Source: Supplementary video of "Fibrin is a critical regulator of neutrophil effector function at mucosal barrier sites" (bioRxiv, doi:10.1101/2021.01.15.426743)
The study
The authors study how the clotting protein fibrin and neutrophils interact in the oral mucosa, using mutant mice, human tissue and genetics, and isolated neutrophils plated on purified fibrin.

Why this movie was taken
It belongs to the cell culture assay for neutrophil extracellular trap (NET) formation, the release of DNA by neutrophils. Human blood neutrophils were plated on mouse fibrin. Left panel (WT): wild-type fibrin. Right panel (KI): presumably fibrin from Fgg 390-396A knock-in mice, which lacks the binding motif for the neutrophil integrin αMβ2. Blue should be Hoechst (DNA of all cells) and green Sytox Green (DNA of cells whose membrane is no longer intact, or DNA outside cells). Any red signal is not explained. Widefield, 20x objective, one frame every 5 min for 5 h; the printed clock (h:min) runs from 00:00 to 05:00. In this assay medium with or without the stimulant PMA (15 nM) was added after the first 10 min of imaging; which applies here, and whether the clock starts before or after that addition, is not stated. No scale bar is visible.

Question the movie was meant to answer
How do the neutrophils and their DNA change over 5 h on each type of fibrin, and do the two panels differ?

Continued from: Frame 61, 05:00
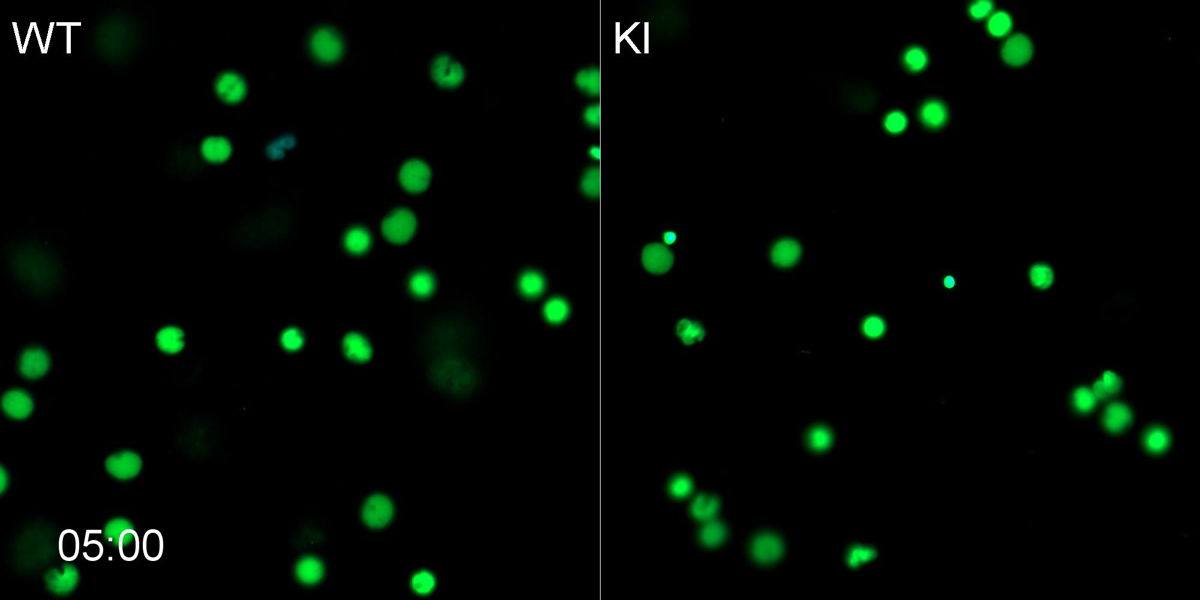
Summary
Human neutrophils on fibrin pass from a resting state with compact, lobed nuclei that exclude Sytox (00:00) to complete loss of membrane integrity. By 00:40 a minority on both substrates admit Sytox, some probably handling-damaged. On WT fibrin a wave of chromatin loosening begins around 01:20. Lobes swell and blur within minutes while Sytox stays out, as expected if proteases or PAD4 act on histones before the membrane fails. Many KI cells follow later, and both populations breach rapidly between about 02:10 and 03:20.

Two main outcomes appear. Most nuclei fill with Sytox over 10 to 30 minutes or more and remain discs or lobes, suggesting a leaky membrane around DNA that is still held together. A minority burst: usually within 5 to 10 minutes a swollen nucleus becomes a ragged, Sytox-bright mass, which then thins to a faint cloud, fitting NET-like release. Intact discs keep their Sytox meanwhile, so the thinning is not bleaching. The unexplained red is best read as Sytox exceeding its level in the last frame: where red is present, green already sits at its final value. It therefore highlights DNA that later disperses, as well as passing dead cells. All settled KI cells are breached by 03:20; the last WT cell begins leaking at about 04:30. If PMA was present, it probably drove much of this death; PMA-driven NET release does not need adhesion in other work (PMC6781793).

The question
Partly answered. On both fibrins, nuclei loosen and membranes fail until no intact cell remains (00:00 against 05:00). KI begins with more Sytox-positive cells (about 12 of 25 against 8 of 37 at 00:40), pauses, then catches up by 02:45 and finishes first. The missing αMβ2 motif therefore does not prevent death here. The possible difference is in how DNA is released: ten WT nuclei burst (01:05 to 04:30) against three on KI (01:35, 02:45, 03:20). None of the early Sytox-positive cells ever burst. Among cells still intact at 00:40 the gap shrinks to about 10 of 29 against 3 of 13, well within chance. One small field each, uncertain PMA and early death on KI leave it unproven that fibrin binding promotes NET release.

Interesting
1. Membrane leak and chromatin release can be separate steps. One KI nucleus fills with Sytox for 10 to 15 minutes before spreading (03:05 to 03:20), and two WT nuclei stay compact while leaking for two hours or more, then burst (04:25, 04:30). A remaining lamina or cell remnant could hold the DNA. I am fairly sure of the sequence, not of the mechanism. Test: image lamin B, a plasma-membrane marker and DNA together every 30 seconds, with PAD4 or elastase inhibitors.

2. Some nuclei admit Sytox while still lobed, including one KI cell from about 01:30 and others on both fibrins near 02:45. Membrane failure may thus precede full decondensation, as in necrosis or pore-mediated lysis. Moderately sure. Test: block gasdermin D or necroptosis and stain citrullinated histone.

3. Two tiny KI nuclei stay condensed and bright in both dyes to 05:00 and never expand. One is resident from the start; the other probably settled at 01:35 after drifting in already Sytox-positive. They may be apoptotic cells whose chromatin resists loosening. Low confidence. Test: label annexin V and active caspase-3 beforehand, and compare fresh with aged neutrophils.

